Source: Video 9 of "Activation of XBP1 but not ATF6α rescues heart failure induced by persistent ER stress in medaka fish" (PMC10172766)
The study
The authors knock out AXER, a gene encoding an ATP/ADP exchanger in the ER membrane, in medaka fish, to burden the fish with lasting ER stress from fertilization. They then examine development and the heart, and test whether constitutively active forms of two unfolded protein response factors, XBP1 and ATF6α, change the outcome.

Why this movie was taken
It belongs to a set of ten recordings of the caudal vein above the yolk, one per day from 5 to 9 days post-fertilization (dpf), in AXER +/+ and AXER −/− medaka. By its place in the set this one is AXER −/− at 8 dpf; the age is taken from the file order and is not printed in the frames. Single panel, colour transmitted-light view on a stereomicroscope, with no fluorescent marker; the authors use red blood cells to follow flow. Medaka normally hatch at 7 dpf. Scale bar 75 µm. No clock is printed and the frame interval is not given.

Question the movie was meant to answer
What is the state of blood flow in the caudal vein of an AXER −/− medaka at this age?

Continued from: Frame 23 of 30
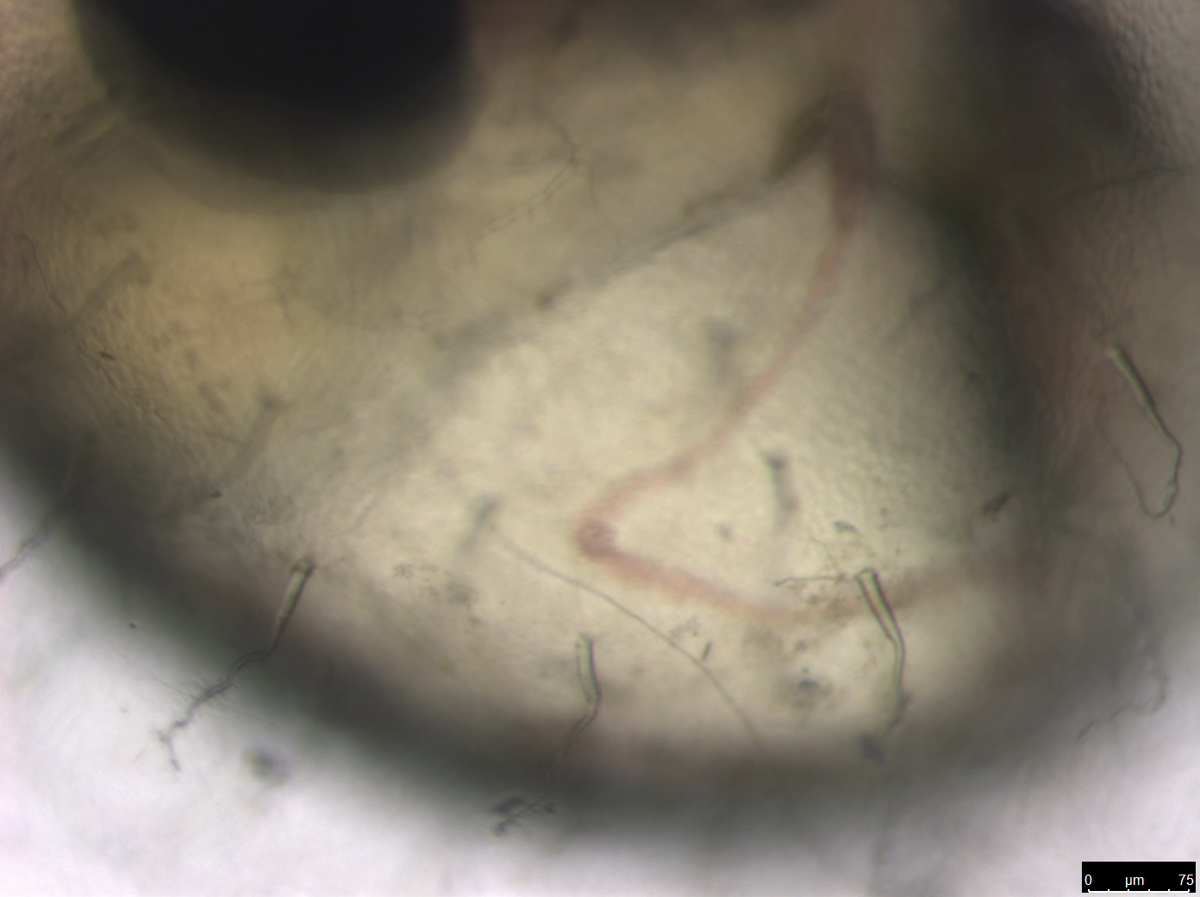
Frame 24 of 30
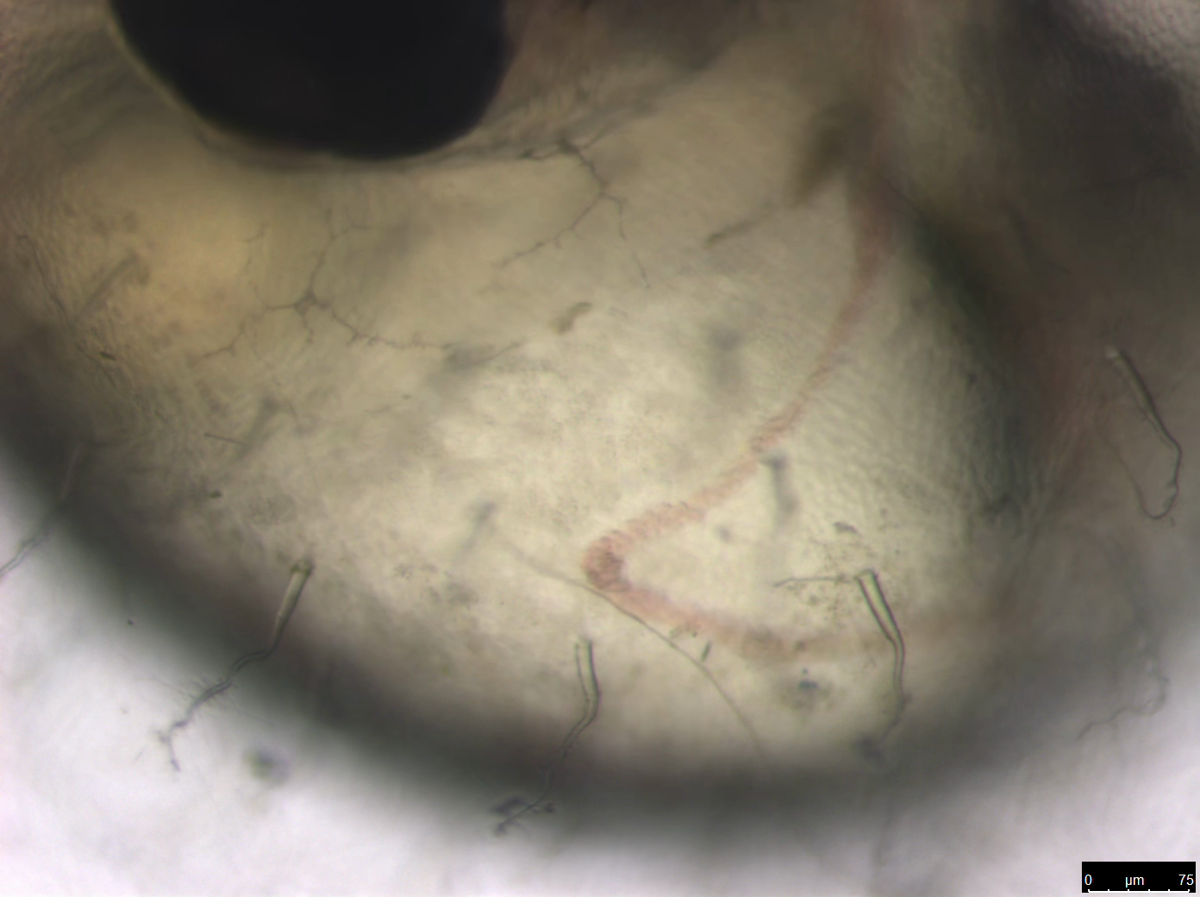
The embryo recoils only in part from its twitch: the eye draws back from the yolk by roughly 20 µm and slides sideways, and the branched melanophores return sharply to view, while the chorion's filaments again hold still. The yolk covering does not go back. The vein's bend moves a further 25 µm or so, away from the head, so body and yolk are settling into a new position. A quick movement followed by recoil fits muscle contracting and then relaxing, and makes an outside push less likely. The AXER −/− embryo therefore probably retains working body muscle and motor drive, but this says nothing direct about its heart.

The red-cell column stays unbroken, and the twitch leaves no visible gap or emptied stretch. As focus returns, the dense patch reappears at the bend and the column just upstream shows fine cross-banded mottling. This shift of the tissue is far larger than the earlier creep of the blood, so transport cannot be measured across this step.

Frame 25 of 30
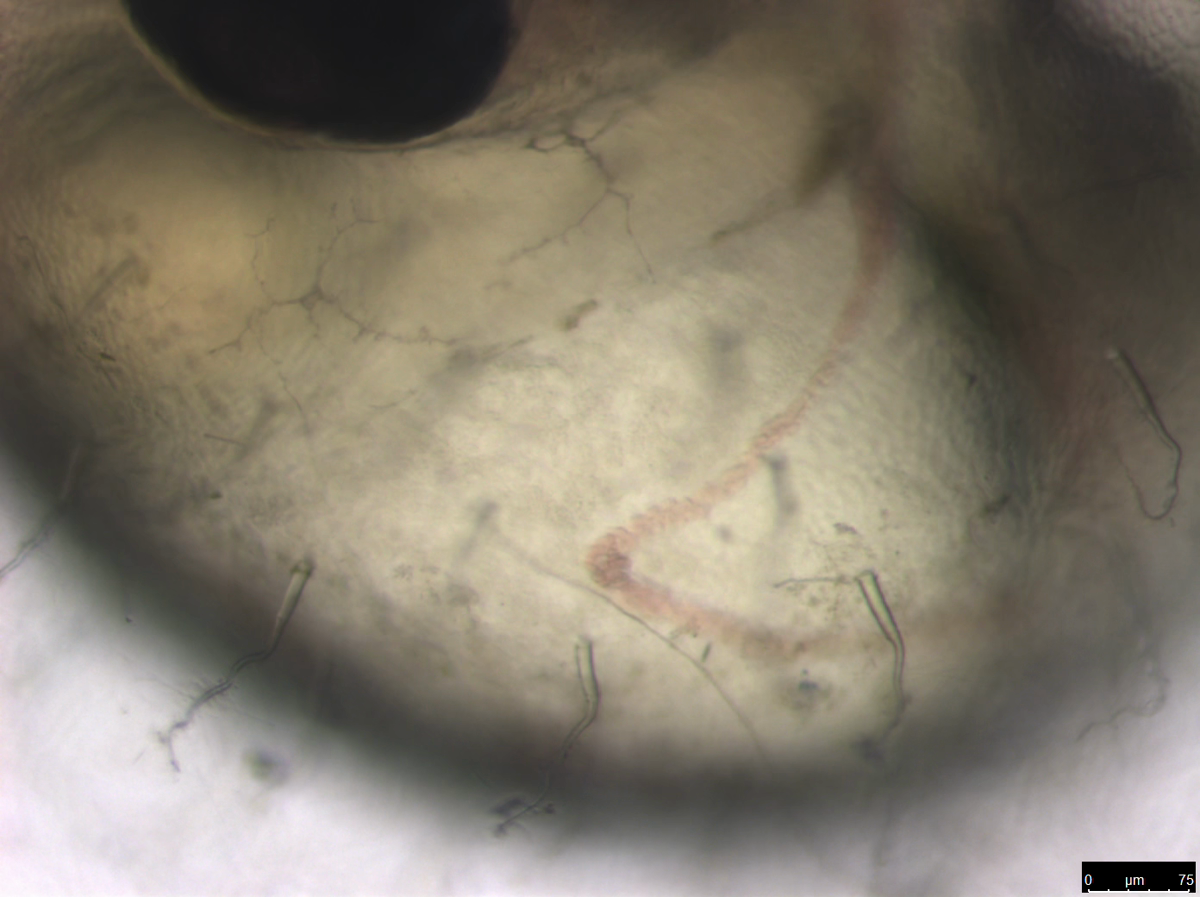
The embryo is still settling after its twitch, probably as its muscles finish relaxing and the body recoils within the chorion. The eye moves another 10 µm or so away from the yolk, less than in the previous step, while the chorion's filaments stay put. The eye's rim sharpens and the melanophore processes beside it open into small loops, so the head is probably also rolling slightly or rising into focus. The melanophores and the vein's bend follow by only about 5 µm, which suggests that the yolk covering is pulled along by the head rather than moving by itself.

The vein remains filled and unbroken. Its mottling upstream of the bend and the dense patch at the bend shift with the surrounding tissue, with no clear extra displacement along the vessel. Creep as slow as before the twitch, a fraction of a micrometre per frame, would be hidden by this larger movement; fast flow would still have scrambled the grain. The shading between eye and yolk moves with the body too, so the heartbeat cannot be followed in this step.

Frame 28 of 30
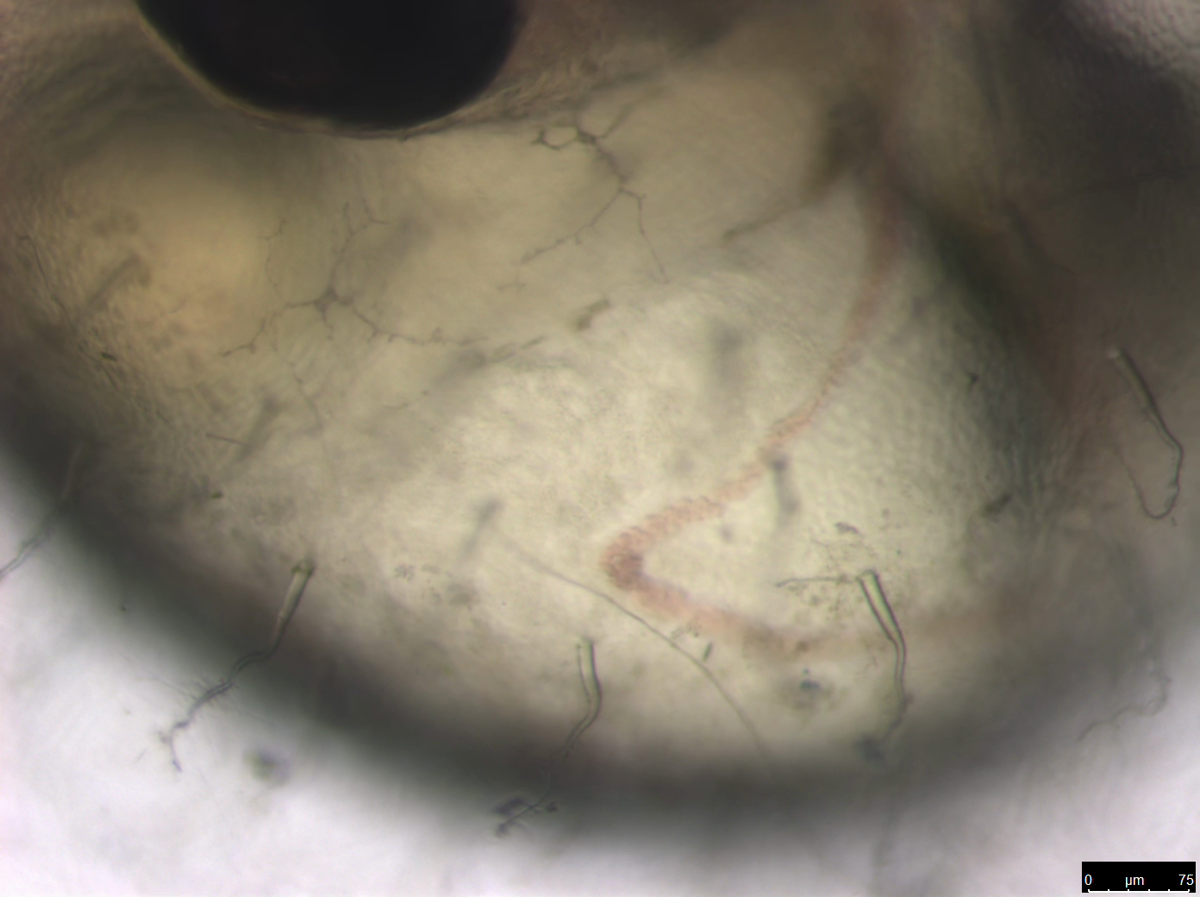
The embryo's relaxation from the twitch runs down: the head and yolk covering shift by about another 10 µm, mostly over the first two steps, and the head almost stops by the last. The eye draws away from the yolk while the branched melanophore beneath it moves sideways, so the covering between them is stretched and fine folds running from the eye stand out. This suggests soft, elastic tissue, perhaps over a fluid-filled space, that deforms with the body. While it deforms, the heart's faint rhythm cannot be separated from tissue movement.

The vein's bend travels about 10 µm while the chorion's filaments hold nearly still, and it is still creeping after the head slows, as expected if the yolk covering follows with a lag. The red-cell column rides along unbroken, its dense patch still at the bend and its grain still recognizable from frame to frame. That again rules out fast flow. Movement of the cells relative to the vessel is less than the uneven stretch of the tissue around it, so whether the slow creep has resumed cannot be told.

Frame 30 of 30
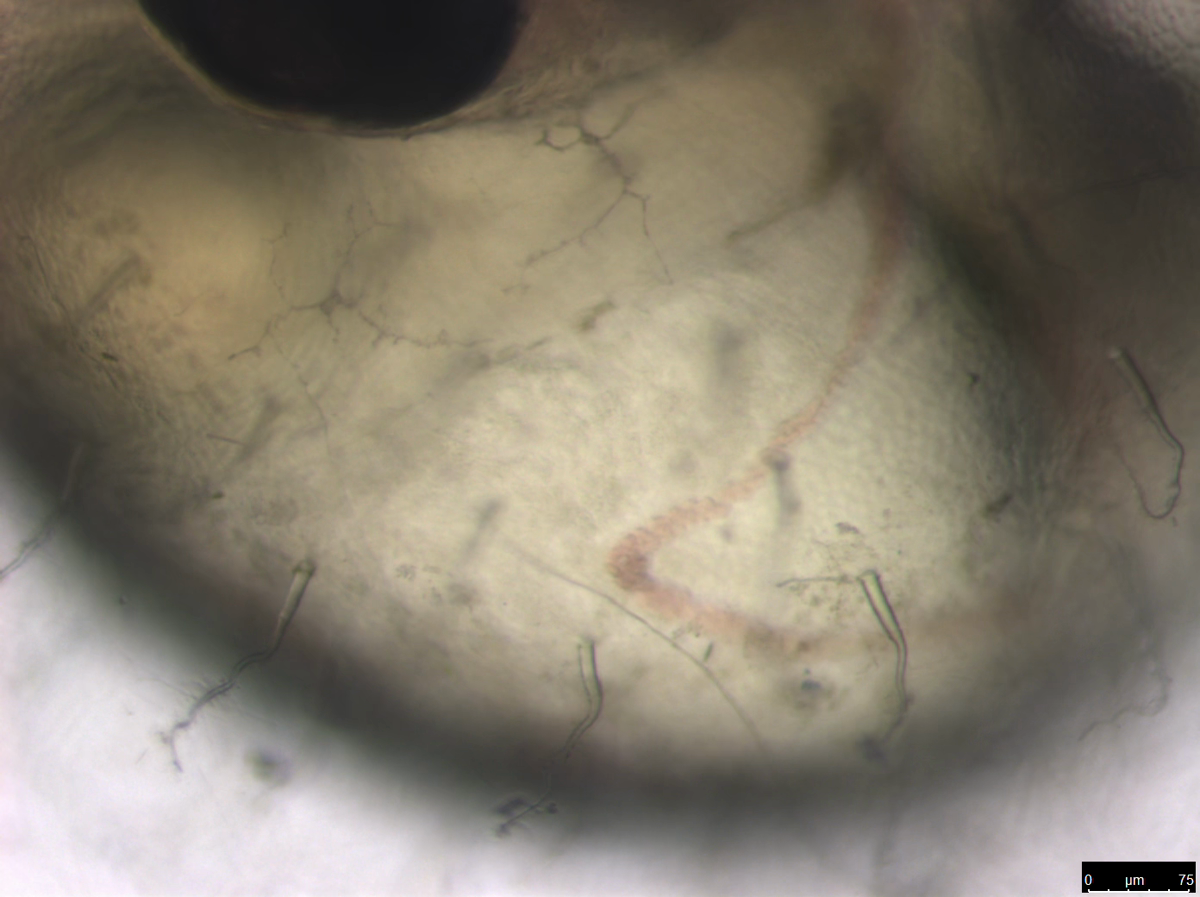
The yolk covering is still creeping after the twitch while the head has come nearly to rest: the vein's bend moves about 4 µm and the branched melanophore below the eye about 3 µm in the same direction, yet the eye shifts less. The fine folds beneath the eye soften, so the stretch between head and yolk is probably easing. This lagging recovery supports a soft, viscous and elastic covering. The shading between eye and yolk brightens at frame 29 and dims at frame 30, as in its earlier rhythm, so the heart has probably kept beating.

The red cells travel with the vessel, and no separate movement along it exceeds about 1 µm over these last frames; creep at the earlier pace would be too small to prove. Over the whole movie, this AXER −/− embryo keeps a filled, unbroken vein and most likely working body muscle. Its blood moved in one direction at only some 0.3 to 0.5 µm per frame upstream of the bend while the body was still, beside a probable heartbeat. Flow was therefore very slow but not absent. Weak pumping caused by ER stress could explain this, but neither contraction strength nor ER stress is seen here.

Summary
In medaka, this vein returns blood over the yolk to the heart, so its flow depends on the heart's pumping and an open path. The AXER −/− embryo has made red cells and a vein that stays filled throughout. From frames 1 to 22 the body is still, and the red cells creep in one direction, from the corner of the yolk through the bend and onward. Marks upstream of the bend slide about 6 to 8 µm in these 21 steps, roughly 0.3 to 0.5 µm per frame, and those at the bend about 3 µm. Between eye and yolk, faint shading rises and falls about three times in ten frames, and a strip along the yolk border changes in the opposite sense; this is most likely the beating heart.

At frame 23 the embryo moves inside a stationary chorion, most likely through a body-muscle twitch. The head recoils in part at frames 24–25 and is nearly still by frame 28, while the yolk covering is still creeping at frame 30; eye and bend both end some tens of micrometres from where they began. The blood column rides along unbroken. An ATP-poor ER is expected from AXER loss, since depleting it in human cells lowers ER ATP and BiP activity (PMC6113206), but ER stress is not visible here. Only frame numbers are available as times.

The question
Blood in the caudal vein is still moving, but extremely slowly, and no pulse can be resolved in it. The grain of the column is nearly identical in neighbouring frames and slides along the vessel, so fast flow hidden in a packed column is excluded for frames 1–22. After the twitch, tissue movement hides creep this slow.

The companion recordings support a defect, if their frame intervals are the same and file order gives the age. In the +/+ embryo at the matching age, the grain is replaced between neighbouring frames. In the AXER −/− recording placed at 7 dpf, cells move about 2 to 3 µm per frame, and in the one placed at 9 dpf the grain does not move. This embryo lies between those two, close to arrest. No speed per second can be given, and one embryo per recording does not show how variable this is.

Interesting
1. The heart seems to beat regularly beside almost motionless venous blood. Each beat may eject very little, blood may leak back through the heart, as happens in some medaka embryos at low temperature (PMC3936829), or resistance elsewhere may be high. The rhythm and the creep are measured; the link between them is a guess. Focusing on the chambers to measure stroke volume and valve backflow, with vein flow in the same embryo, would separate these.

2. Body movement persists with almost no circulation (frames 23–25). Zebrafish embryos survive several days without circulation (PMC7554775), probably on oxygen diffusing through the skin, and medaka muscle may do the same. Muscle contraction is likely, but that muscle tolerates AXER loss better than the heart is a guess. Touch responses and cardiac output could be scored in the same embryos.

3. The embryo remains inside its chorion, late if it is 8 dpf. Hatching enzyme is secreted by gland cells (PMC5412296), so a burdened ER might limit it. However, the +/+ embryo placed at 8 dpf also appears to be unhatched, with its tail curled and what look like chorion filaments at its rim, so these movies do not tie the delay to AXER. Hatching times and chorion digestion in stage-matched siblings would test it.

